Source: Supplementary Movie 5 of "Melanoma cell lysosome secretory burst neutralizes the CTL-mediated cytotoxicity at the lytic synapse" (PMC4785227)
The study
The authors put human cytotoxic T lymphocytes (CTL) together with human target cells in culture and image the contacts between them, to study the target cell's side of the encounter, in particular its late endosomes and lysosomes.

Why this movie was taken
It follows the lysosomal compartment of a live melanoma cell meeting CTL. The target is a D10 cell (metastatic melanoma line) pulsed with 10 µM of the viral peptide that the CTL recognise. It expresses CD107a-GFP, a marker of late endosomes/lysosomes, shown in pseudo colour as an intensity scale. Two CTL were loaded beforehand with avidin-sulforhodamine (red), which labels their lytic granules. The coloured signals are overlaid on a grey image of the cells. Single panel, spinning-disk confocal microscope, 40x objective. The clock at upper left gives minutes and seconds, from 00:00 in the first frame to 40:07 in the last. Scale bar 5 µm.

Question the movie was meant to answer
How are the CD107a-GFP vesicles of the melanoma cell and the red granules of the CTL distributed over time, before and during cell contact?

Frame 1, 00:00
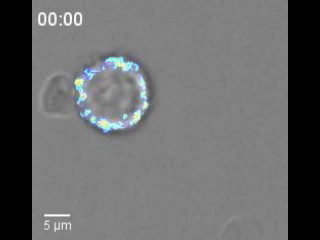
A melanoma cell is about to be tested by killer T cells, and its own lysosomes are what is being followed. A CTL recognises viral peptide on the target's HLA class I molecules, forms a synapse, moves its lytic granules there and releases perforin and granzymes. Perforin opens pores in the target membrane, and granzymes enter to trigger death. The target need not be passive: in other cells, calcium entering through membrane wounds makes lysosomes fuse with the surface, which helps repair, and lysosomal proteases can degrade perforin. The experiment asks whether the target's CD107a (LAMP-1) compartment reorganises when a CTL engages.

At the start, the D10 cell is rounded, about 14 µm across, and its CD107a-GFP vesicles fill a rim of cytoplasm around a signal-free centre, probably the nucleus. Brighter clusters, likely crowded or larger vesicles, are scattered around the whole rim, so the compartment has no clear pole. A smaller cell, by size probably a CTL, already lies against one flank, yet the vesicles are not concentrated on that side. It shows no distinct avidin-labelled granules in this plane, so neither its granule position nor productive recognition can be judged. Another cell is just visible at the field's edge.

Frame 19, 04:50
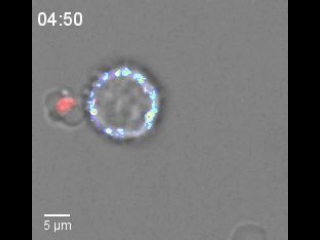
The smaller cell now shows that it carries lytic granules, so it is a loaded CTL or what remains of one: an avidin-labelled cluster comes into view by 02:54, nearly drops out at 03:52, and is strong at 04:50. This in-and-out probably reflects the cell rolling or moving its granules through the thin optical section, not new granules forming. It keeps changing shape beside the same flank of the melanoma cell; probing would look like this, but its round lobes could also be blebs of a stressed cell. At 04:50 its granules sit in the body of the cell, behind a granule-free lobe, so they are not docked at the contact. In other CTL, strong recognition can bring granules to the synapse within minutes; this one may be scanning, weakly triggered or unfit.

The D10 lysosomes shuffle within the rim, leaving sparser stretches, but do not gather toward the small cell; a bright cluster persists on the far side. A small red-channel-like spot inside the contact-side rim from 03:52 could be transferred or ingested avidin, or simply the top of the CD107a intensity scale.

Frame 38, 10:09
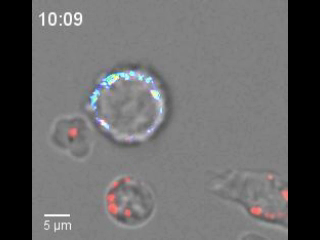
Two more avidin-loaded cells have arrived, but the D10 cell is not in a clear synapse with either. One sinks into the focal plane at 06:46, rounded, with its granules crowded along one side, and then barely moves. The other enters from the field's edge and polarises, pushing out a broad front by 08:42–09:11 and a tapered one toward the target's neighbourhood by 10:09. Its granules sit mainly behind this front, as expected of a migrating T cell that has not yet turned its secretory machinery toward a target.

With two clearly CTL-like cells in view, the small lobed one may be a shrunken or damaged labelled cell. It pulls back, leaving a small protrusion on the D10 surface, then returns close to the flank.

The D10 lysosomes become strongly one-sided from about 08:13, while the small cell is detached. The quarter of the rim away from the newcomers holds about half the CD107a signal, and the stretch toward them is almost empty by 09:11. The total visible signal also halves by 07:44 and then largely recovers, so movement in depth contributes. Without CTL contact, intrinsic polarity or cell rolling explains this better than a response.

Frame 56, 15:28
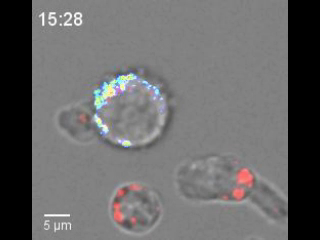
The D10 cell's CD107a compartment becomes more lopsided before the migrating CTL touches it. The bias present since about 08:13 is weakest at 12:34, when vesicles line most of the rim, but by 13:32 they crowd into one sector, and at 15:28 they form a patch several vesicles deep holding about two thirds of the signal in a quarter of the rim, with the opposite rim nearly bare. Probably vesicles travel along microtubules toward a shifted organising centre. The texture inside the cell does not turn with them, so spinning in the plane is unlikely, although rolling in depth could contribute. The patch lies on the half of the cell bearing the small labelled cell, which has stayed pressed against it since about 12:34, but its densest part is beside the contact and the bias began while that cell was detached, so a response to it is possible, not shown.

The small cell's avidin signal swells, then fades by 15:28; without visible transfer into the target, movement out of focus is as likely as release.

The migrating CTL extends and withdraws lobes, then surges forward after 14:30, trailing a long tail. Its granules remain behind the cell body, and it stops several micrometres short of the target, so it has formed no synapse. The rounded CTL stays inactive.

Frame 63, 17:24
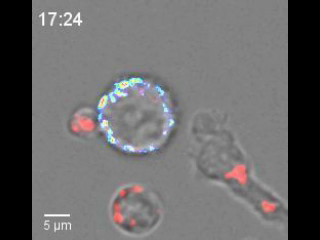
The D10 cell's lysosomes partly spread out again while it still has no synapse with the migrating CTL. The deep CD107a patch thins from about 16:26, and by 17:24 scattered vesicles line nearly the whole rim, including the side that was almost bare. Yet the old patch keeps the brightest vesicles, and its quarter of the rim still holds about half the signal, down from two thirds. The compartment has therefore relaxed without losing its pole, as expected of bidirectional microtubule traffic around a lasting polarity, or of slight rolling through the optical section.

The small cell stays against the flank as its avidin signal returns by 15:57 and persists. This favours movement through focus over granule release for the earlier fade. Its granules approach the contact side at times, next to the edge of the patch, so a link cannot be excluded.

The migrating CTL changes course: it reaches toward the rounded CTL at 15:57, withdraws, then extends a ruffled front toward D10, stopping about 2–3 µm short. Its granules stay behind the front and partly in the tail, the arrangement of a crawling cell, not one aiming secretion. It may be sensing the target or simply searching.

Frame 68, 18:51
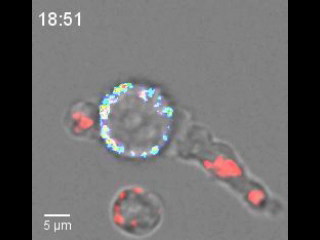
The migrating CTL has now made first contact with the melanoma cell. Its front bridges the gap by 17:53, and by 18:22 a broad lobe is pressed against D10, whose flank flattens, probably under force from the CTL's actin-rich front and adhesion. At 18:51 a thin, broad front still lies along that flank. In other CTL, this is how receptors sample peptide–HLA before the centrosome and granules reorient. Here, the main granule cluster moves forward about 3 µm with the body but remains some 9 µm from the contact, with another cluster in the tail. The contact is young and its secretory machinery is not yet docked.

D10 has not massed its lysosomes there: CD107a vesicles are sparse along most of the new contact, with one brighter cluster at its edge, while the densest remain on the opposite side. That cluster is within the earlier flicker, so it is not yet a response.

The small labelled cell puts out a lobe away from D10 and enlarges, favouring a live, motile cell, although blebbing remains possible.

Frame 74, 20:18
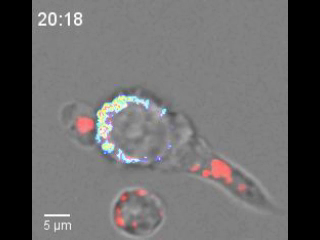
The melanoma cell now has a labelled cell on each side, and its lysosomes again mass on the side of the small one. That cell's avidin-labelled granules draw together from a spread cluster at 18:51 into a compact ball against the contact by 20:18. This resembles a CTL aiming its secretory machinery, although the cell still has rounded, bleb-like lobes. Directly opposite, D10's CD107a vesicles thicken from 19:49 into a band several vesicles deep, probably by microtubule transport.

On the other flank, the migrating CTL spreads a broader front and D10 becomes egg-shaped, while vesicles almost vanish from that contact. The CTL's main granule cluster stays put, but a few granules run ahead to about 5 µm from D10 and the tail cluster fades, possibly early reorientation.

D10 lysosomes may thus be drawn to the contact with docked granules, or pushed away by the newcomer. But they were already biased to this side before the migrating CTL arrived, and the side facing it was already sparse, so the simplest reading is that an existing polarity has deepened. Neither secretion nor damage is visible.

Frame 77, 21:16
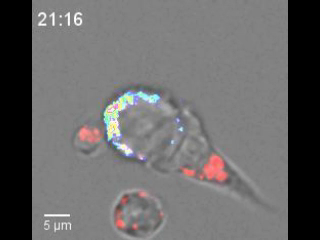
The melanoma cell is now held mainly by the migrating CTL, whose contact is maturing while the contact with the small labelled cell narrows. The CTL broadens into a wedge with its front spread across a flattened D10 flank. D10 shifts about 1.5 µm toward it, probably pulled by adhesion and actin-driven traction. The CTL's trailing granules join its main cluster, which advances only about 1 µm, so its granules are gathering but not docked. This could be early reorientation or simply the tail being drawn in.

The small cell shrinks to about 5 µm across and barely touches D10 at 21:16, while its compact granule ball loosens through its body. The docking seen at 20:18 was therefore brief.

D10's CD107a band nevertheless persists, centred opposite the migrating CTL rather than on the small cell. Because vesicles favoured this half long before the CTL touched, the band reflects prior polarity at least as much as displacement away from the new contact, and attraction to the small cell's docked granules becomes less likely. Only a few small vesicles appear near the migrating CTL's contact, too few to call recruitment.

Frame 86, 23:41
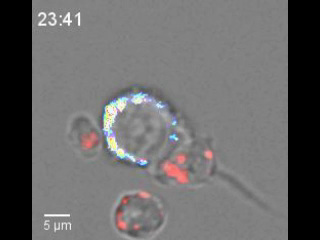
The migrating CTL is now turning its secretory machinery toward the melanoma cell. Its main avidin-labelled granule cluster leaves the rear, stretches along one side by 22:14 and lies near the front by 23:12, an advance of roughly 6–7 µm that leaves it about 2–3 µm from D10 at 23:41, almost 6 min after first contact. In mouse CTL, granules likewise reach the synapse about 6 min after contact (PMC4448150). One granule group stays behind at the tail base, so the granules are not simply carried forward with the body. This is probably dynein-driven transport toward a centrosome reorienting to the synapse, as in other CTL. The cell also rounds up and its tail thins to a strand, suggesting that it has stopped crawling.

D10 becomes rounder as the CTL's broad front contracts. Its CD107a band stays opposite this contact, in the half of the rim it has favoured since about 08:13, while the few small vesicle clusters near the contact at 23:41 resemble those at 21:16. Lysosomes have therefore not visibly answered the approaching granules.

The small cell keeps changing shape beside D10, with its granules often facing it.

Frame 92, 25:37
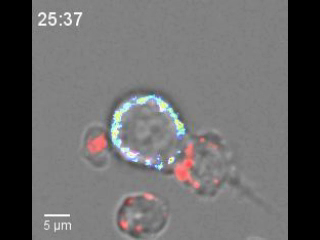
The migrating CTL has now brought its lytic granules up to the synapse, and the melanoma cell's long-standing lysosome polarity breaks down over the same two minutes. The CTL draws in the thin lobes that hugged D10 at 24:10, and by 25:37 its main granule mass is spread along the contact, within about 1 µm of the target, while a few granules stay scattered behind. This is the position from which a CTL can secrete, probably after its centrosome has reoriented, but release itself is not visible.

In D10, the dense far-side CD107a band thins as vesicles fill the flanks, first on one side by 24:39, then on the other by 25:08. The far quarter of the rim falls from about half of the signal to 29%, close to an even share, ending a bias that had lasted about 16 min. Vesicles reach both edges of the contact, where the bare stretch shrinks from roughly 8 to 5 µm, with one bright cluster facing the granules. This weakens the idea that the contact itself pushes lysosomes away. The coincidence with granule docking suggests a response, but so far the vesicles have evened out rather than gathered at the synapse. The small cell's granules again pack against D10, without drawing lysosomes there.

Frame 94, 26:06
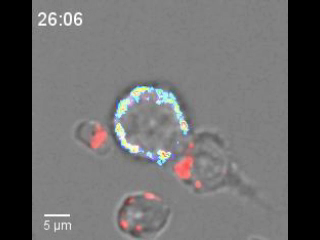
The CTL is concentrating its lytic granules at the synapse, while the melanoma cell keeps its lysosomes at the edges of the contact. In about 30 s, the band of avidin-labelled granules that lay along the contact condenses into one compact mass about 3 µm across. Most of the granules scattered behind drop out, leaving one small spot at each side. This fits granules gathering around a centrosome docked near the target, as in other CTL, though some may have left focus. The avidin signal gives no clear sign of release.

In D10, the small clusters at the contact edge nearest the granules are replaced by one larger, brighter CD107a cluster, probably by merging or clustering of vesicles, and the opposite edge also gains a bright spot. The roughly 5 µm between them stays nearly bare, so lysosomes flank the synapse rather than fill it. D10 shifts just over 1 µm, so rotation may contribute. The small cell's granules still face D10, without local lysosome build-up.

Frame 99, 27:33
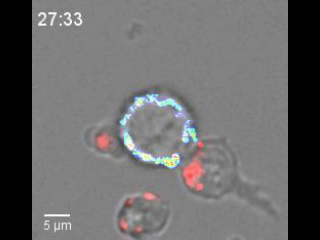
The melanoma cell's lysosomes are closing in on the synapse from both sides while the CTL keeps its lytic granules aimed there. The bright CD107a cluster nearest the granules persists and broadens. At the opposite edge, vesicles advance after 27:04 and by 27:33 form two short rows, the outer one reaching within about 1 µm of a small CTL granule. The bare stretch narrows from about 5 to 3 µm as the far-side band thins. Rotation within the plane would not move both edges inward, so directed transport, probably along microtubules, becomes more likely, although out-of-plane tilt remains possible. The sixth of the rim facing the granules, almost empty until 25:08, now holds about a fifth of the signal. That is only just above an even share, so the sector has been refilled rather than enriched.

The CTL's granule mass stays compact without clear signal loss, so secretion is not shown. D10 and both attached cells shift about 1–2 µm together while the rounded CTL stays put, suggesting adhesion holds them as a unit. D10 remains intact and round. The small cell's granules retreat slightly from its contact, where no lysosomes gather.

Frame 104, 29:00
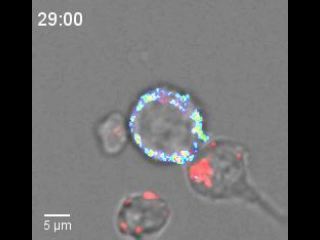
The melanoma cell's lysosomes now reach into the synapse itself instead of only flanking it. The CD107a cluster at one edge of the contact lengthens into a dense strip by 28:02 and stays there. A few dim vesicles appear in the bare stretch at 28:31, and by 29:00 they form a thin chain from the opposite edge, leaving a gap of only about 1 µm facing the CTL. Stepwise filling from both edges fits vesicle transport along microtubules, although tilt could still contribute. The redistribution is not yet a polarisation: vesicles remain all around the rim, and the sixth of it facing the granules holds about a fifth of the signal, hardly more than an even share.

The CTL keeps its avidin-labelled granules massed within 1–2 µm of D10, without clear loss, so neither secretion nor membrane repair is shown. D10 moves about 2 µm, still attached and intact.

The small cell's avidin signal suddenly fades at 29:00 as its outline changes contrast, so it has probably moved in depth rather than degranulated.

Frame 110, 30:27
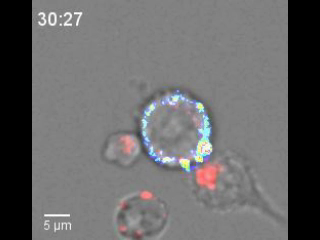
The melanoma cell is now concentrating lysosomes at the synapse, directly facing the CTL's lytic granules. The CD107a strip beside the contact persists at 29:29, then draws toward the contact and compacts. By 30:27 it is the brightest cluster in the cell, nearly 3 µm across, with a smaller one beside it and another at the opposite edge. Fainter signal links them along the contact, while the far rim thins to a fine, dimmer line. The sixth of the rim facing the granules rises from about 17% of the signal at 29:29 to 38% at 30:27, more than twice an even share. This is the first real enrichment there, about 12 min after contact and 4–5 min after the granules docked. Simultaneous gain and loss supports vesicle transport toward the CTL, followed by crowding or fusion among lysosomes, though tilt may contribute.

The CTL's granule mass stays compact, within about 1 µm of the nearest lysosomes. Its outline roughens by 30:27, perhaps from ruffling or a focus change. The faint contact signal could be small vesicles or CD107a inserted in the membrane, so exocytosis and repair remain unproven, and D10 stays intact.

The small cell's avidin disappears and returns, confirming movement through focus.

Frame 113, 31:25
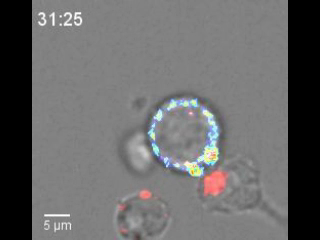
The melanoma cell keeps its lysosomes concentrated at the synapse, now in two dense clusters that bracket the CTL's lytic granules. At 30:56 the brightest CD107a cluster takes on a second lobe facing the CTL, as its small neighbour brightens, and by 31:25 the two form one compact mass about 3 µm across, consistent with crowding or fusion of vesicles. The cluster at the other edge brightens and grows until it lies within about 1 µm of the granules. A thin, set-back chain links the two, while the faint signal along the contact itself fades, so it gives no support for CD107a building up in the membrane; brief exocytosis cannot be excluded.

The far rim regains several bright vesicles, so its thinning at 30:27 was not lasting; the accumulation is local, not a wholesale shift. The CTL's granule mass stays compact and bright, and the pair shifts about 2 µm together, suggesting firm adhesion. D10 stays round and intact. The small cell has again moved in depth, losing its avidin signal as it blurs.

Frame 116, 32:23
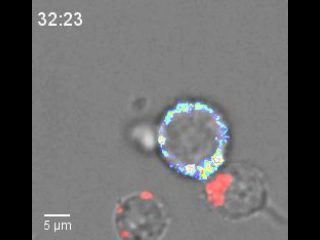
The melanoma cell has closed the gap between its two lysosome clusters, so its densest CD107a signal now forms a belt across the synapse facing the CTL's lytic granules. By 31:54 the larger cluster extends along the contact, and the one at the other edge splits into two parts. By 32:23 several bright clusters sit side by side over about 7–8 µm. The adjoining flank dims, suggesting that nearby vesicles may supply the belt, probably along microtubules. The sixth of the rim facing the granules has held over a third of the signal for about 2 min, although vesicles still line the far rim and a small tilt could contribute.

The CTL's granule mass stays within about 1–2 µm of D10 but becomes irregular and stretches away from the contact, after a small granule appears behind it at 31:54. This looks like granules joining or loosening, without the signal loss expected from massive degranulation. D10 moves about 2 µm with the CTL and remains round and intact, so neither lysosome exocytosis nor repair is shown. The small cell, still blurred, draws no comparable accumulation.

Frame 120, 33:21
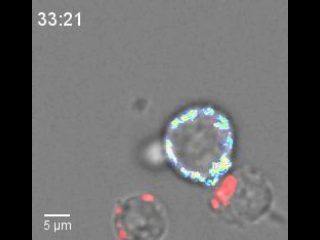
The melanoma cell keeps its lysosomes at the synapse and packs many of them more tightly, as the CTL's granules flatten against the contact. By 32:52 D10's separate bright clusters on one side of the belt join into a thick strip, which by 33:21 is a mass several vesicles deep, consistent with crowding or fusion. The rest of the belt becomes thinner and dimmer. D10 also draws out a blunt corner at the contact, probably under CTL traction, with only weaker CD107a signal in it. About a third of the signal has now faced the granules for roughly 3 min.

The CTL's granule mass loses its backward extension by 32:52 and lies along the synapse, then a small granule group separates at 33:21. The smaller avidin area could reflect compaction, movement out of focus or limited release, so secretion remains unproven.

Vesicles also remain bright elsewhere on the rim, so the redistribution is not exclusive to the synapse. A pale streak facing the small cell is mostly its refracted light on D10's rim, not lysosomes gathering there. D10 shows no blebbing or collapse.

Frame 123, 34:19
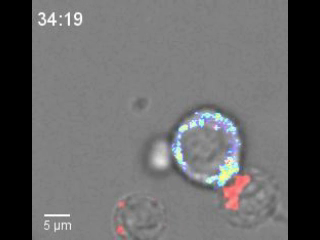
The melanoma cell packs more of its lysosomes against the synapse while the neighbouring rim empties. At 33:50 a bright CD107a cluster lies just beside the main mass. By 34:19 the mass is continuous, spans about 5–6 µm of the contact and fills the blunt corner that held only weak signal at 33:21, while about 4 µm of adjoining rim is almost bare. This order fits nearby vesicles moving in along microtubules and crowding or fusing. The far rim's large clusters also break into smaller, dimmer ones. About a third of the signal or more has now faced the granules for nearly 4 min.

The CTL's separated granules rejoin the main mass, which stretches along the contact about 1 µm from the lysosomes. With avidin area recovered, compaction or focus explains the earlier decrease better than release. The unattached CTL turns pale at 34:19, its internal texture fading as it loses its largest granule spot, so it may be in trouble without having engaged the target. D10 and its CTL move nearly 2 µm together; D10 remains intact.

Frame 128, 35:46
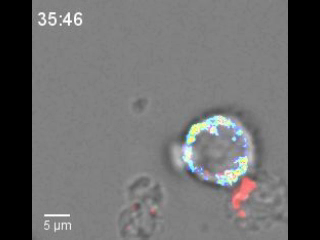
The melanoma cell keeps lysosomes at the synapse, but their concentration there relaxes and the rest of the compartment refills. The dense CD107a mass splits into separate clusters by 34:48, which spread along the contact by 35:17 and rejoin at 35:46 as a thinner belt about 7 µm long, still facing the CTL's granules. Meanwhile the far rim thickens into a bright band. The share facing the granules falls from about 35% to 24%, so the sharpening at 34:19 was temporary. Vesicles probably cycle both ways on microtubules, although D10's rounding as its blunt corner disappears, or a small tilt, could contribute. Lysosome exocytosis could also thin the mass, but nothing here shows it.

The CTL's granules remain within about 1–2 µm of D10, compacting at 35:17 and then stretching backward, without clear evidence of secretion. The pair shifts about 2 µm, and D10 stays intact.

The unattached CTL appears to die. It blows out into a pale, nearly featureless dome about 11 µm across at 34:48–35:17, with its contents pushed to one side, and at 35:46 is replaced by two small bodies with few granules. This looks like membrane failure and collapse, not a cell starting to crawl. The small cell's bright, out-of-focus body overlaps D10's rim, so the apparent CD107a gain there is unreliable.

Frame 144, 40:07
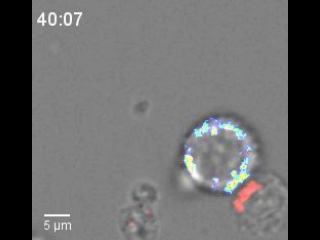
The melanoma cell ends the movie with lysosomes still gathered at the synapse, directly opposite the CTL's lytic granules. The CD107a clusters there separate at 36:15, compact by 36:44 and stay bright through 38:40, while the far-side band breaks up. By 40:07 a belt about 5 µm long faces a parallel band of avidin-labelled granules 1–2 µm away. Both cells' vesicles are thus aligned across the contact, probably by microtubule transport on each side. Between a fifth and a third of the signal, at times slightly more, has faced the granules for about 10 min. The earlier bias to the opposite side was both stronger and longer, about 16 min, so persistence alone does not prove a response; its place opposite the granules, and its onset after they docked, are the better evidence.

From about 36 min the vesicle ring draws in from D10's outline, and at 39:09 the vesicles dim inside a clear rim, then largely recover; a change in depth explains this better than lysosome loss. D10 remains round without blebbing and hardly moves. This fits a target resisting attack through lysosome exocytosis, but neither granule release, lysosome fusion nor repair is shown.

A bright strip beside the small cell mixes its refracted light with CD107a, so recruitment there cannot be judged. The two remnants of the unattached CTL barely change, as expected of a dead cell.

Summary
A CTL that recognises peptide–HLA polarises its lytic granules to the synapse for secretion. The target can answer: in other cells, lysosomes fuse at membrane wounds and help repair them. Here, the D10 cell's CD107a vesicles start scattered around the rim (00:00), then from about 08:13, with no CTL attached, favour one side. That bias reaches two thirds of the signal in a quarter of the rim at 15:28, only partly relaxes by 17:24 and lasts about 16 min. The migrating CTL makes contact at about 17:53 on the opposite, nearly empty side, with its granules still far behind (18:51). It brings them forward from about 22:14, to 2–3 µm from D10 at 23:41, and has them at the contact by 25:37. D10's old polarity dissolves over the same period (24:10–25:37). Lysosomes then flank the synapse (26:06), fill it from both edges (29:00), become enriched there (30:27), and join into a belt (32:23) that loosens but still faces the granules at 40:07. Microtubule transport probably drives both movements. From 25:37 to 35:46 the attached pair also moves about 13 µm while the unattached CTL stays put, probably because the CTL tows its target. D10 stays round without blebbing; neither secretion, lysosome exocytosis nor repair is shown.

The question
The movie answers the question about distribution clearly for this one pair. Before contact, D10's lysosomes go from evenly spread to strongly biased to one side (08:13 onward), and the migrating CTL's granules lie behind its front. Early contact does not draw lysosomes (18:51–23:41): the sixth of the rim facing the CTL holds 0–3% of the signal in most frames. After granules dock (25:37–26:06), it regains an even share by about 27:33, reaches 38% at 30:27, and stays at 21–39% to the end, about 10 min. The accumulation is partial, as vesicles still line the far rim, and it is shorter and weaker than the pre-contact bias. The reversal in place and its timing, not its persistence, therefore suggest a response to docking or secretion. Spinning in the plane is unlikely, because the cell's inner texture does not turn with the vesicles between 23:41 and 30:27. Rolling in depth and the other attached cell leave uncertainty. Protection is not tested.

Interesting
First, D10's lysosomes leave the far side 6–8 minutes after contact, as the granules dock, and become enriched at the synapse only about 12 minutes after contact, filling it from the edges inward. Perforin wounds and calcium entry could be the trigger, rather than adhesion. Confidence in the order is fairly high, in the cause low. Massing need not mean survival: in another movie of this study, a control-shRNA D10 cell also has lysosomes crowded on the CTL side, yet swells with a large clear blister, which this cell does not. Test with a calcium reporter, perforin-deficient CTL, calcium chelation or nocodazole in the target.

Second, the earlier one-sided bias arose while the small labelled cell was detached, yet later lay largely beside it. It may reflect the target's own centrosome position, or be reinforced by the small cell, which often packs granules against D10 but may be damaged, as its round lobes resemble blebs. Confidence in the bias is high, in its cause low. Test with a centrosome marker, volumetric imaging, a viability dye and a degranulation reporter.

Third, the unattached CTL pales at 34:19, blows out into a clear dome by 35:17 and collapses into two small bodies at 35:46 that then barely change. It probably dies without touching the target, from handling, imaging damage or an earlier encounter; focus alone does not explain the swelling. Test with a membrane-integrity dye, a caspase reporter and unlabelled CTL.

